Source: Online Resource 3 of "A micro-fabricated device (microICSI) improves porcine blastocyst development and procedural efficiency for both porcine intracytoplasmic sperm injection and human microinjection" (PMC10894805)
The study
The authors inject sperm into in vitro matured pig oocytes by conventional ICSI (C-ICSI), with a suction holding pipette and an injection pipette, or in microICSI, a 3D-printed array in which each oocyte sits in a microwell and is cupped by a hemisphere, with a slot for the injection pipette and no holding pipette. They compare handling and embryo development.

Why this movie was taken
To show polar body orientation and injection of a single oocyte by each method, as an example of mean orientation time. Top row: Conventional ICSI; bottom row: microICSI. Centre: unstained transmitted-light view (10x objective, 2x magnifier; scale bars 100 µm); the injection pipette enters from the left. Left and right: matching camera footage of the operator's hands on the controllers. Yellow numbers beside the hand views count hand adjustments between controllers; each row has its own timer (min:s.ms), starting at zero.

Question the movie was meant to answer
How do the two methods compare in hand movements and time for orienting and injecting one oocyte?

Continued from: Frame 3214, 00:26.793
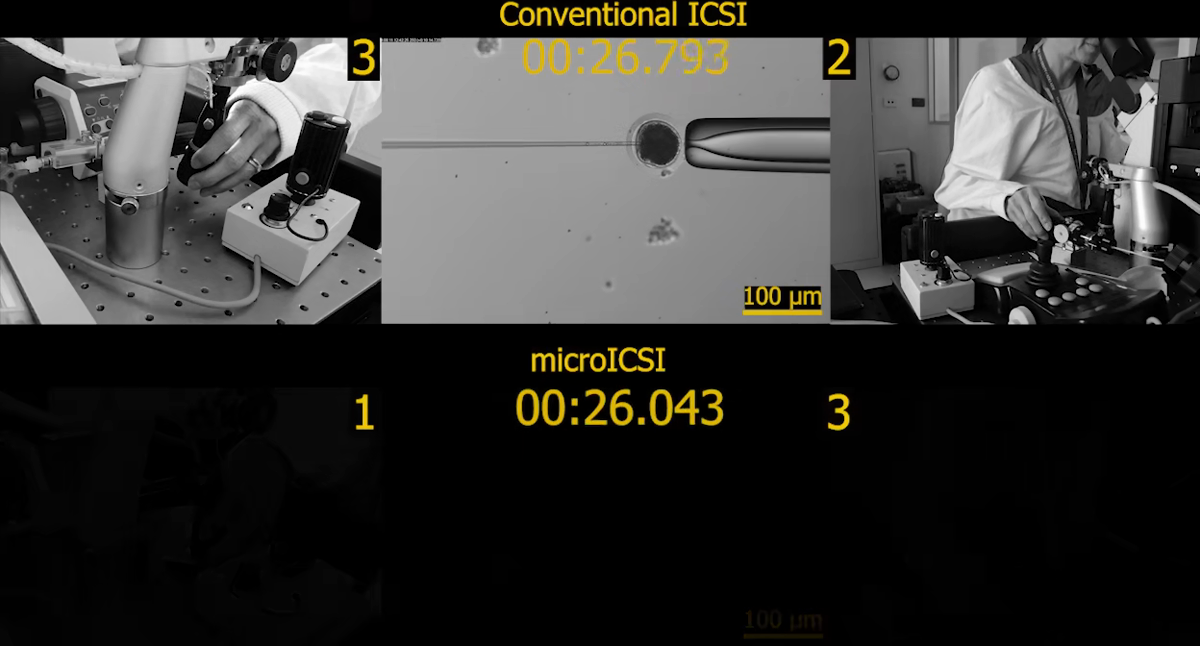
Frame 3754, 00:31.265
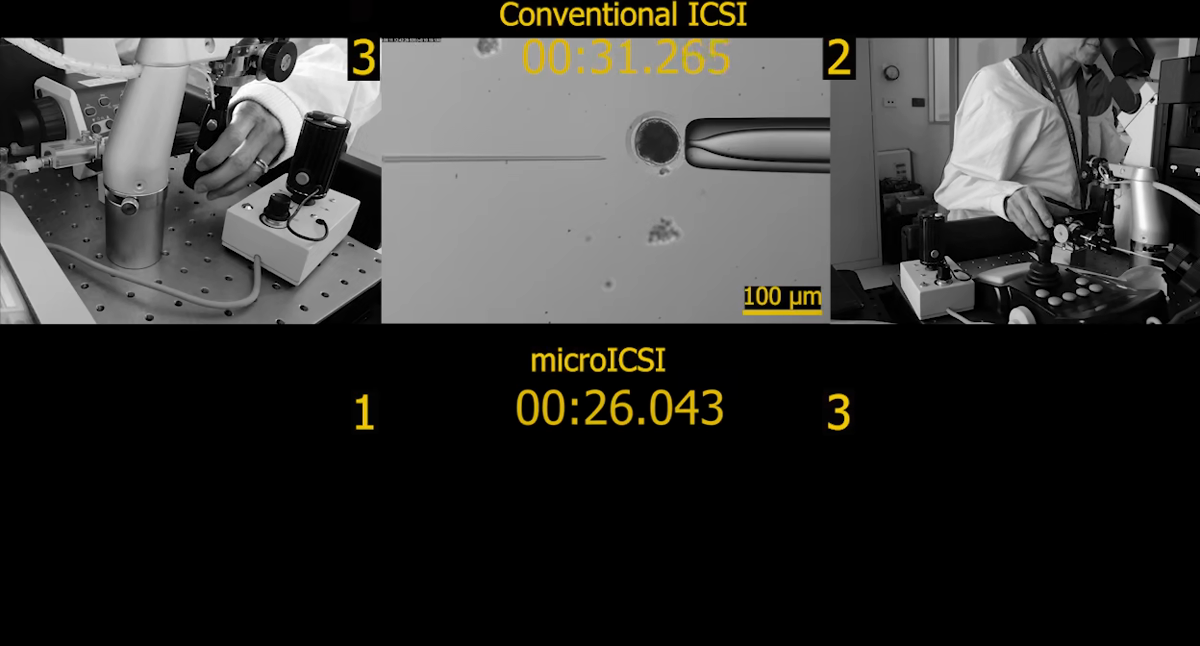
The conventional oocyte has very probably been injected, and the needle is now out of it. The droplets had all re-entered the ooplasm by about 27.7, and a fainter speck along the lumen wall travelled behind them toward the cell until about 27.5. That speck could be the sperm, but it was lost before the ooplasm, so release itself is not seen. A dark boundary, probably between fluids in the needle, then advanced along the shaft by about 20 µm by the scale bar and drew back. It fits continued expulsion, but the tip is hidden in the ooplasm and the shaft may also have shifted. In the last 0.7 s the needle withdrew to roughly 30 µm outside the zona and slipped below the cell's midline.

The oocyte neither followed the needle out nor turned; its attached body remains on the underside. It dipped only slightly toward the needle and came back, so suction resisted the drag that carried the microICSI oocyte across its well. The ooplasm is round with no visible leakage, consistent with a small sealed wound. The timer is still running, at counts of 3 and 2.

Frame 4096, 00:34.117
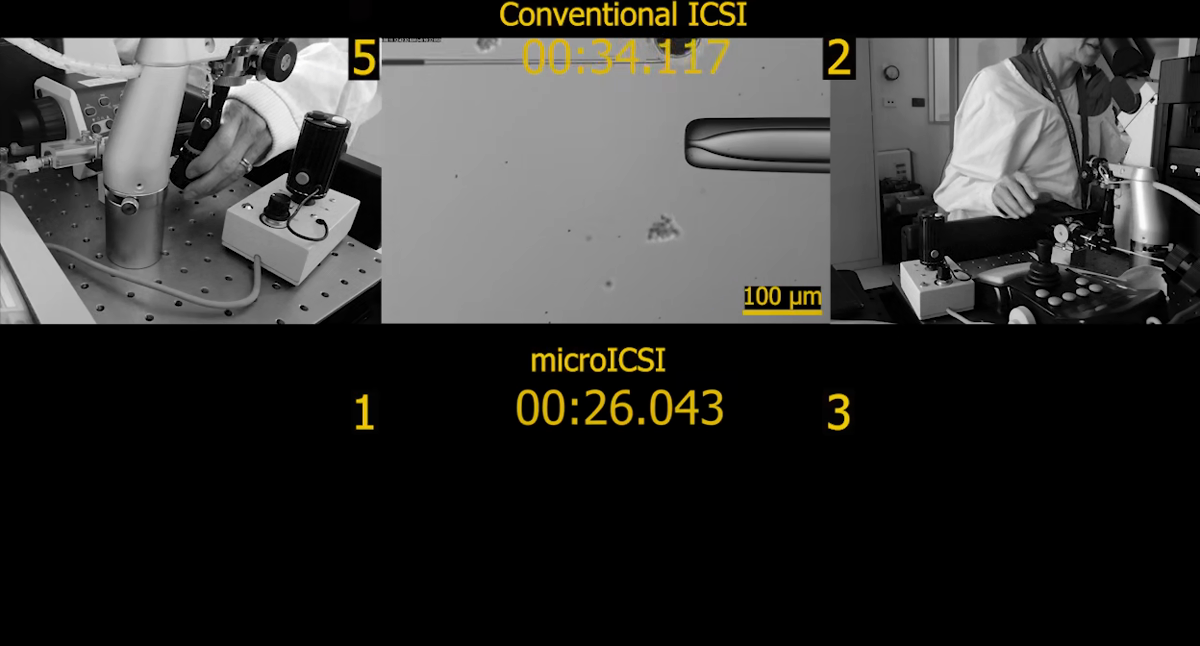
The conventional oocyte has been released and cleared from its support. With the left hand on another control near 32.5, the cell slipped about 4 µm by the scale bar off the holding pipette's mouth although the needle was well away. That mirrors the jump at capture and shows suction letting go, so the earlier stillness was a real grip. After the hand returned, the needle slid beneath the cell and swept it roughly 125 µm by the bar sideways to the field's edge in under half a second. It met little resistance, as expected with suction off. I see no trail of leaked ooplasm, though part of the cell is now hidden.

The dark boundary in the needle shaft returns as the shaft advances and travels with it, so its earlier appearance may have been partly shaft movement. The droplets drawn from the ooplasm and returned to it remain the better evidence of injection.

The conventional counts are now 5 and 2 at 34.117, about 8 s beyond microICSI's finish at 1 and 3. This single pair compares handling only, and neither oocyte's activation nor survival is tested here.

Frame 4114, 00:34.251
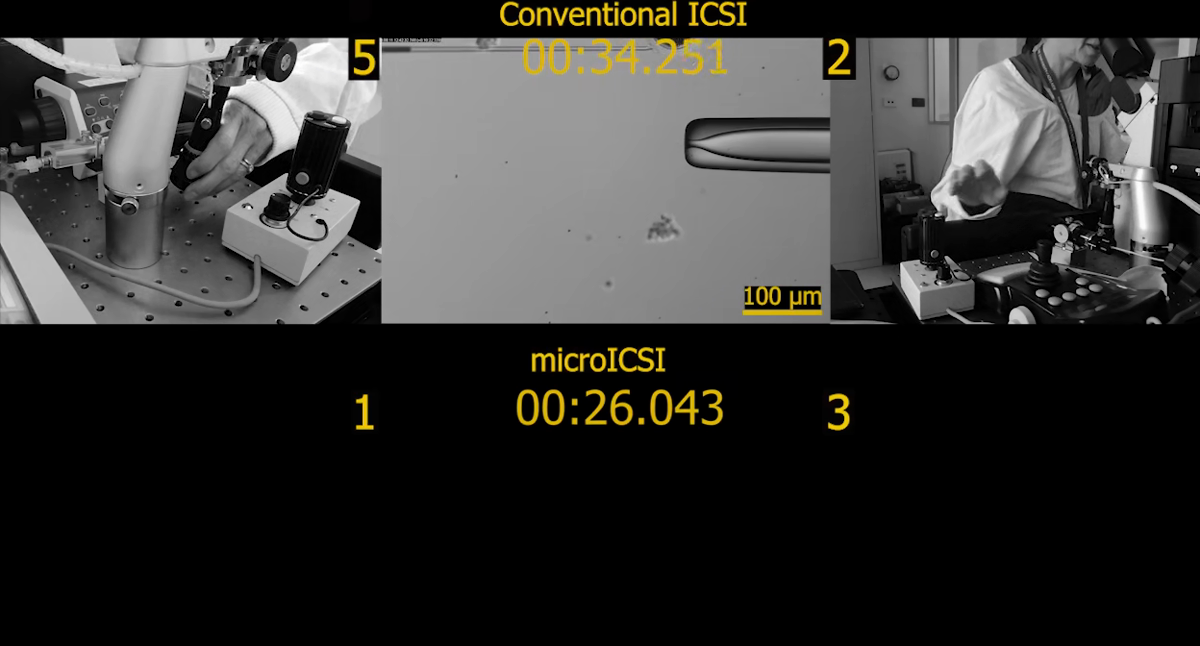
The conventional oocyte has been parked mostly beyond the field's edge, and the needle is letting go of it. Over this 0.13 s the cell moves a little further out, so only the rim of its dark ooplasm and zona still shows there, partly covered by the timer. The needle tip has begun to slide back from it along its axis without pulling the cell along, so the zona is not stuck to the glass. The debris on the dish floor and the empty holding pipette stayed put, so the cell was moved by the needle and not by a stage shift. It probably offered only the drag of the medium, in keeping with suction having been released. The visible rim stays smooth and no ooplasm trails from it, though a slow leak from the hidden injection side could not be seen.

The operator's right hand is lifting and swinging toward another control, but the counts still read 5 and 2 against microICSI's 1 and 3, and the timer is 8.2 s past microICSI's finish. Sperm delivery, resealing and activation remain untested.

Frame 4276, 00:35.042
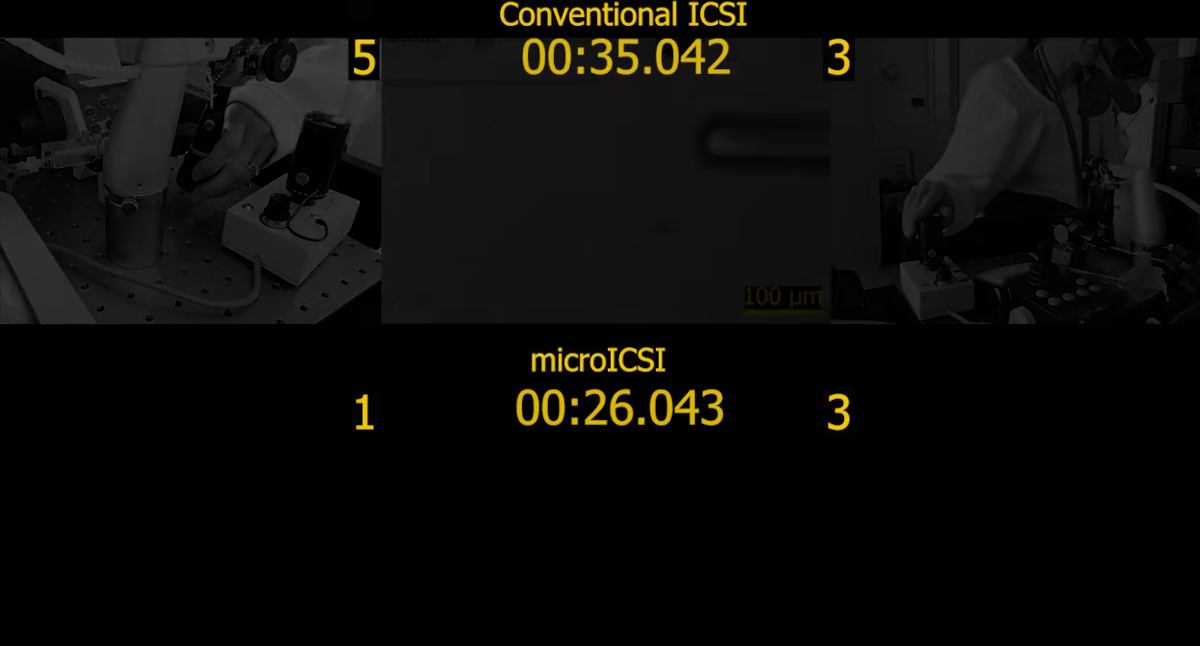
The conventional oocyte stays where it was left, its rim still showing at the field's edge, while its support is dismantled. The needle eases back without the cell. With the right hand now on its controller, the empty holding pipette lifts out of focus while debris on the dish floor stays sharp, reversing the lowering seen near the start. The timer stops at 35.042 with counts of 5 and 3, and the final darkening is an editing fade.

MicroICSI finished at 26.043 with counts of 1 and 3, so it took about 9 s less and had half the total count. The hemisphere probably saves work because it stands ready as counterforce, whereas the holding pipette must be lowered, have its suction turned on and off, and be raised again. This is one pair, and the microICSI row joins two clips, so its timer leaves out whatever passed between orienting and injecting. Each oocyte was injected with a possible polar body on its underside, off the needle path, but neither body is confirmed, so orientation accuracy is unresolved, as are sperm delivery, survival and activation.

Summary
An oocyte meets the injection needle with an elastic zona and a stretchy oolemma, so it rolls or slides away unless something supports its far side. The conventional oocyte began free, was rolled by off-centre contacts and jumped to the holding pipette near 12.5 as suction caught it. It flattened against the needle until about 19.7, then sprang back. A dark speck, probably the sperm, appeared in the lumen; droplets were drawn out of the ooplasm from about 24 to 26 and returned by 27.7. The needle withdrew just before 31.265, suction let go near 32.5, and the cell was swept to the field's edge by about 34. The microICSI oocyte was pushed into the hemisphere by 4.521 and probably turned there. After a cross-fade at 12.0 to 12.9 to a later clip of the well with the same label, the oocyte flattened to 18.0, recoiled within 0.15 s, gave up and took back droplets from 19.5 to 20.7, followed the retracting needle and came free by 26.043. Penetration is very probable in both. Neither ooplasm visibly leaked. Sperm release, a confirmed polar body, activation and survival were not seen.

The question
For this pair, microICSI needed less handling and time: hand counts of 1 and 3 (total 4) by 26.043, against 5 and 3 (total 8) by 35.042. That is half the total count and about 9 s, or 26%, less. The 26.460 and 35.042 frames show the final values. The hemisphere supports the cell passively, whereas the holding pipette was lowered, had its suction apparently turned on and off, and was raised again. Part of the gap is operator pace: the drawing out and return of ooplasm lasted about 4 s in the conventional cell and just over 1 s in microICSI. The movie answers handling clearly for this example, but only partly as a comparison. It shows one pair, a microICSI timer that runs across two clips whose own stamp is apparently tens of minutes apart, different end points (the conventional cell is also cleared away), and no separately timed or verifiable polar body orientation.

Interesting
First, both oocytes dented and recoiled alike: width fell by about 15% against suction and 12% against the cup. Both zonae probably yielded suddenly, and the two supports seem mechanically similar here (moderate confidence). Force-sensing needles with membrane dye could compare peak strain and rupture in cup and suction.

Second, both needles drew out droplets, probably ooplasmic lipid, after the recoil (fairly confident), so the oolemma probably broke under suction, not the push. In other work this aspiration may harm the spindle (PMC12401136). The microICSI cell was then also dragged across its well. Calcium or dye-leak measurements against aspirated volume, with later cleavage, could test for harm.

Third, in the conventional oocyte the body stuck to the zona and a pale body inside it turned together by about 60°, so zona and contents rolled as one. Whether the spindle keeps that register is unknown (low confidence), yet that determines whether orientation protects it. Zona-bound beads with polarised-light spindle imaging could track both.

